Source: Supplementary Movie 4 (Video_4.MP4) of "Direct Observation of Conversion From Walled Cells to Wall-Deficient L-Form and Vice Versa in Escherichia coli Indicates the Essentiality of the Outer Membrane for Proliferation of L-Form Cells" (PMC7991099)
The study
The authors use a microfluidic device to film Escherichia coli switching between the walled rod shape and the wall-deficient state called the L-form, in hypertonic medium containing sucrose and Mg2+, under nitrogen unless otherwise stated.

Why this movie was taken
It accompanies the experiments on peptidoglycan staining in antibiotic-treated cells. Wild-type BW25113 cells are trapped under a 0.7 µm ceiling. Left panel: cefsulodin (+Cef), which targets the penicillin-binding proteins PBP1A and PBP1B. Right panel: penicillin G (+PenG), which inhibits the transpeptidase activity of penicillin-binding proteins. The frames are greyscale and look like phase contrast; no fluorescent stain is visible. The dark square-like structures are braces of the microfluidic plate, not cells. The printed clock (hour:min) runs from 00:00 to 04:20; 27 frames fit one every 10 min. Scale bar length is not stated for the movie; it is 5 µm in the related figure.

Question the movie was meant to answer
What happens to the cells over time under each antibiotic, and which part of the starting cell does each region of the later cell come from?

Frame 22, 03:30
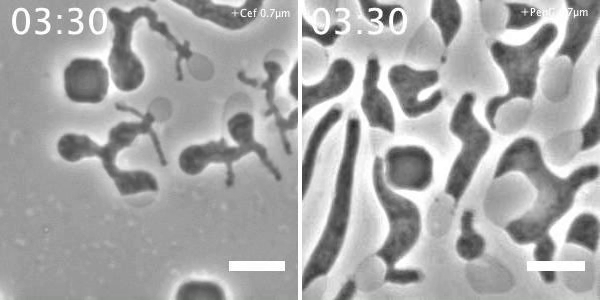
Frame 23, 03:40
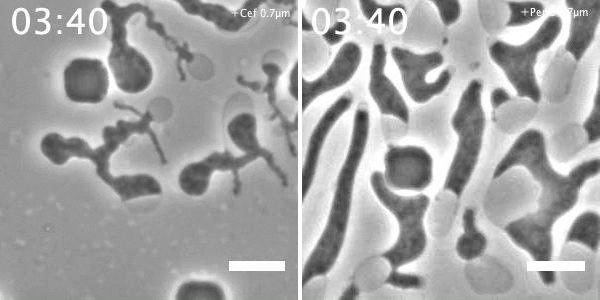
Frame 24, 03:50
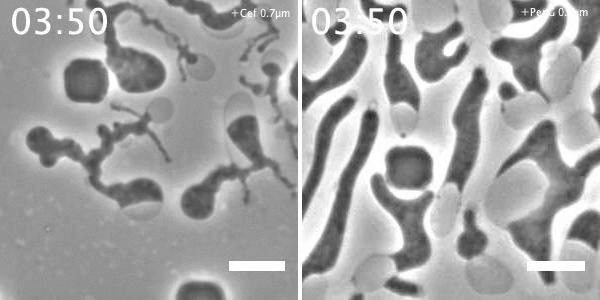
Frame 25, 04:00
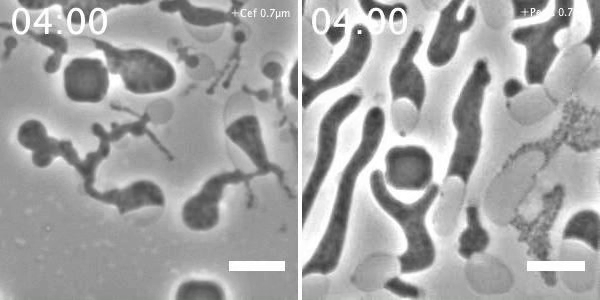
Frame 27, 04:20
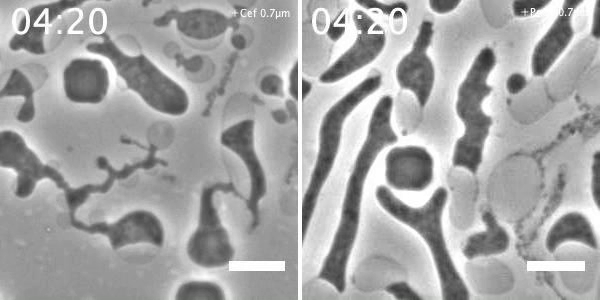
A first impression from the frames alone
A pole may shed a pale cap and then lose its narrow shape. Frames: the long cell has a narrow dark tip at 03:30, a pale cap beyond it at 03:40, and a small pale ring there at 03:50. At 04:00 the cap is no longer on the tip, although a faint pale body lies nearby. The tip then widens into a spearhead by 04:10 and gains a side corner by 04:20. Inference: the cytoplasm may have slipped out of a last piece of polar wall or outer membrane, and the freed tip could then deform. The order, cap loss then widening, fits old polar wall setting arm shape and would give a local before-and-after test of it. The notes record the caps at 03:40 but not this sequel.

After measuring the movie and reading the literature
Bacterial tip sheds pale cap; widening starts earlier
In one wall-deficient E. coli cell a small pale cap appeared to come off one end and drift away, but the cell was already widening before the cap was free, and a neighbour that kept its cap widened too, so this movie does not show that losing the cap changes the cell's shape.

What the cap is made of, and why it left, cannot be tested here: this tip was not imaged in fluorescence before the event, there is no membrane label, and frames are 10 min apart. All that follows rests on one release in one cell.

Under penicillin G, the long cell left of the brace carries a small pale cap on its upper end, faint at 02:50 and clear from 03:00 to 03:40. At 03:50 it is a ring touching the tip, at 04:00 a dim body just beyond, and at 04:10 a free ring about 0.6-0.8 um across (if the bar is 5 um), some 31 px away. The neighbour's cap is visible in the same frame, so the ring is not that cap. Detachment of an envelope body is the simplest reading; a passing particle is less likely but not excluded, and the ring is not found at 04:20.

The proposed sequel is not supported. Width 12-15 px behind the tip is 11.3 px at 03:30, 12.5 at 03:40, 15.5 at 03:50 with the ring still attached, 17.9 at 04:00, and 12.6 at 04:20. The end is narrow again after the cap has gone; the bulge and corner lie 24-42 px back. The cell had been nearly 20 px wide close behind this tip at 02:30-02:40. The one capped neighbour measured widened too, from 10.6 to 14.1 px, then narrowed. Some results favour cap loss: this cell widened more than the neighbour, peaked at this site in the first frame without the cap, and alone formed a bulge above 20 px. A partial contribution stays possible. Crowding is my preferred cause, but it was not measured; Bacillus subtilis L-forms do take the shape of narrow channels and bleb on leaving.

Figure 3C of the source paper is this field at or near the end. Three of three capped tips I could match carry WGA, which the authors take as old peptidoglycan or debris; this cap-less tip shows none. That agrees with old wall leaving with the cap, but other cap-less ends there also lack obvious WGA, so it is weak evidence. The cell entered from outside the field, so its end is not a proven original pole.

No shedding was seen in sampled frames of Movies 2 and 5 (0 of 2), where small caps are not resolved. The nearest independent paper opened, on envelope mutants, shows vesicles forming at plasmolysed tips; what is left as new is one live example in a penicillin L-form. The passages of the source paper that I read do not describe it.

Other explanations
A) Cap loss frees the tip to deform (first reader). For: peak width at frame 25, larger change than in the capped neighbour, and >20 px bulge only after release. Against: widening under way at frame 24, tip narrow again by frame 27, capped neighbour widens too, similar widths at frames 16-17. About 0.15. With 10-min sampling and one cell, a partial contribution, or loss of attachment before the ring visibly parts, is not excluded.
B) The ring belongs to the adjacent cell: both are visible in frame 26. About 0.03.
C) The free ring is debris passing by and the cap simply vanished. For: dim at frame 25, absent at frame 27, 10-min gaps. Against: ring attached first, then further out, similar size. About 0.15.
D) The cap is a halo or compression artefact. Against: seen over several frames, then a closed ring away from the cell; similar caps in Figure 3C coincide with WGA. About 0.03.
E) Caps depend on the dyes present in this experiment. For: not resolved in Movies 2 and 5. Untested; scale and focus also differ.

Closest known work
PMC7991099 (source, opened in passages): same field; WGA-positive caps and HADA arms as an endpoint. Left as new: the time sequence of one cap leaving.
PMC8386018 (opened, passages; nearest independent paper): E. coli mlaE nlpI mutants plasmolyse at the tip and form outer-membrane vesicles of ~200-400 nm there. Same: vesicle from a plasmolysed tip. Different: walled mutants, no penicillin, electron microscopy rather than a live sequence. Left as new: a single live example in a penicillin-induced L-form.
PMC7434903 (opened, passages): B. subtilis L-forms keep a regular tube shape in narrow channels and bleb on leaving. Same: geometry sets L-form width. Different: species, no outer membrane.
PMC7156740 (abstract opening only): Lpp links outer membrane and peptidoglycan.
Other searches gave nothing closer; they match only titles and abstracts of open papers.

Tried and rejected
Ring as part of the neighbour's cap (both present in frame 26). Duplicate frames. Threshold dependence of width: three thresholds; 110 failed for this cell at frame 27 and for the neighbour at frame 20. A first width profile used an unreliable neighbour tip and two failed seeds; replaced by a check. Original pole: followed back by eye to about frames 14-15 and by measurement to frame 16 (frame 15 segmentation failed); the cell enters from outside the field, so not established. Further shedding in Movies 2 and 5: none in sampled frames. WGA and HADA were judged by eye because the figure was not available to the script. Not done: exhaustive count of caps and releases in Movie 4, gap-width measurement, widths of more capped and uncapped tips.

